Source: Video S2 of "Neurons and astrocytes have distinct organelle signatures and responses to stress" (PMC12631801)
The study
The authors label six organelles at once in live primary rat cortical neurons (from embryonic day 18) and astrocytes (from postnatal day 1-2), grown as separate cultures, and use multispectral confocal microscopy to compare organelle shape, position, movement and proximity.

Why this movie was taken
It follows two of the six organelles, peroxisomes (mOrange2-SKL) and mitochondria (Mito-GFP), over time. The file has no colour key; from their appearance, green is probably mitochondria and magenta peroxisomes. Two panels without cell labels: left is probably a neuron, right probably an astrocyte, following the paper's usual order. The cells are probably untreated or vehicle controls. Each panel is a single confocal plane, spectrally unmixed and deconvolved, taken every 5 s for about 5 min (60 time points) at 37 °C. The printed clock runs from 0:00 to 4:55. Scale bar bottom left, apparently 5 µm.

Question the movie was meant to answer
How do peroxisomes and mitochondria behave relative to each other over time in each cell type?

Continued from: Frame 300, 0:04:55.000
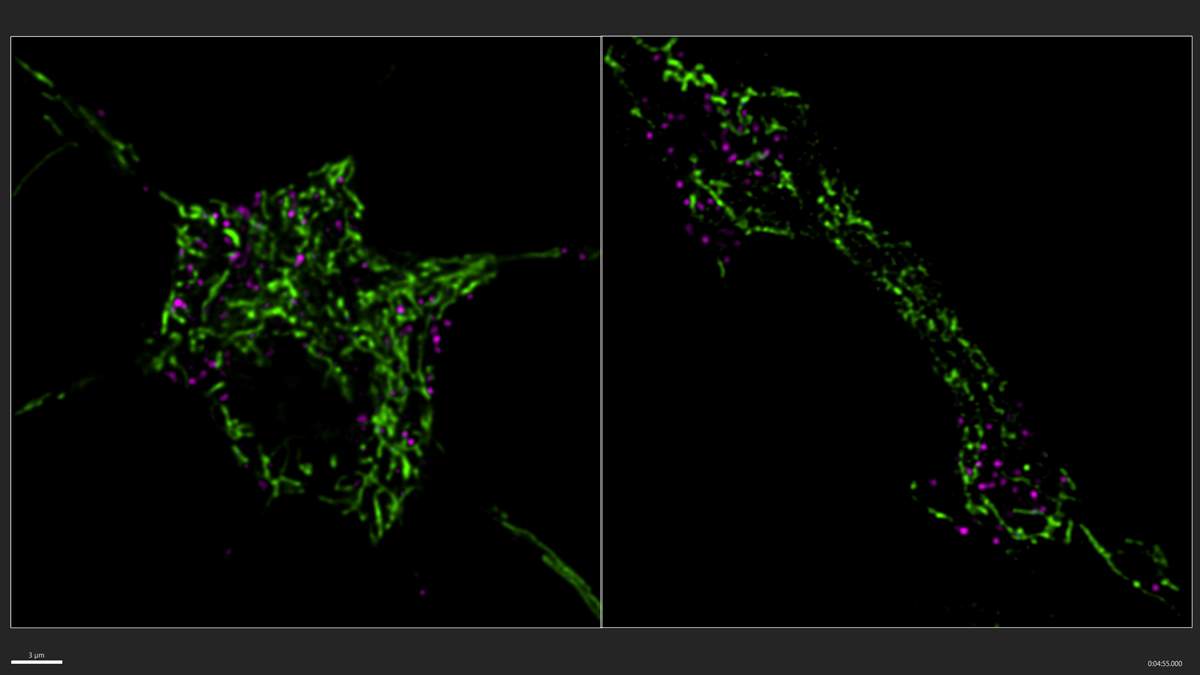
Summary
Mitochondria and peroxisomes share lipid and redox work, so their contacts matter. Both can travel on microtubules, and membrane tethers can hold them together.

In the probable neuron, mitochondria keep a dense mesh around the nucleus and along the processes for the whole 4:55, while individual tubules bend and shift. The brightest upper-soma peroxisome stays within about 0.3 µm throughout. In the right neurite, a peroxisome moves about 1.1 µm along a mitochondrion (3:55–4:05), then rests at its end. Mitochondrial transport left of the soma remains uncertain because focus changes.

In the probable astrocyte, mitochondria reshape more visibly. Hooks, rings and loops form and open within seconds to tens of seconds, and a mitochondrion extends about 2 µm along the lower process (1:55–2:30). Most apparent breaks soon reverse, favouring beading or focus over lasting fission. The organelles of the upper region also slide together by about 2 µm, mostly before 1:35; the lower region does not follow, so the cell itself is probably moving. Peroxisomes otherwise move mostly locally and remain scarce in the bridge.

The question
The movie answers this partly. In both cells, mitochondria reshape around peroxisomes that mostly stay local, and no peroxisome is clearly carried along by a mitochondrion. The neuron's brightest peroxisomes hold position from 0:00 to 4:55 while neighbouring mitochondria change.

In the astrocyte, encounters form, release and recur. A mitochondrial ring surrounds one peroxisome from about 0:05 to 1:15. The side-projection pair touches until about 0:50, then separates to about 1.2 µm by 1:25. After an approach without contact at 2:15, it touches again at about 3:30–3:45 and parts by 3:55. One peroxisome leaves a mitochondrial tip in a 2 µm step between 1:45 and 1:50 and the mitochondrion does not follow. In the neuron, the neurite pair stays together for 50 s, to the end.

Mitochondrial patterns change faster in the astrocyte: over 30 s they keep less of their arrangement than in the neuron. One unlabelled cell of each probable type cannot establish a cell-type difference. A single plane, 5 s sampling and light-microscope overlap cannot prove tethering or exclude reversible tethers.

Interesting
1. The astrocyte's bridge carries many mitochondria but at most two detectable peroxisomes at any time, against roughly 35–45 in the upper region and 30 in the lower. Mitochondrial area differs only two- to three-fold, so peroxisomes may be retained in the broader regions or rarely enter the bridge. The scarcity is clear in this plane; its cause is unknown. Volume imaging of many cells with endogenous PMP70 and labelled microtubules would test it.

2. Astrocyte mitochondria curl and straighten reversibly, sometimes with no peroxisome visible in the bend (2:35, 4:35). The two broad regions come about 1 µm closer during the movie, so slack in the bridge could contribute there; motor forces or cytoskeletal buckling could also drive it. I am fairly sure of the reversible shape change, less so of its cause, because tilt contributes. Fast 3D imaging with microtubule and actin labels, plus brief nocodazole or latrunculin treatment, would separate these.

3. The neuron's brightest peroxisomes stay put while mitochondria beside them change, so their anchor may be something else. In human fibroblasts, loss of the ER tether protein ACBD5 increases peroxisome movement (PMC5294785). In hippocampal neurons about 10% of peroxisomes make long-range movements, and extra ACBD5 cuts such movements in neurites by 70% (PMC6307868). Confinement is well supported here; an ER anchor is a guess. Tracking peroxisomes with an ER label after ACBD5 knockdown would test it.

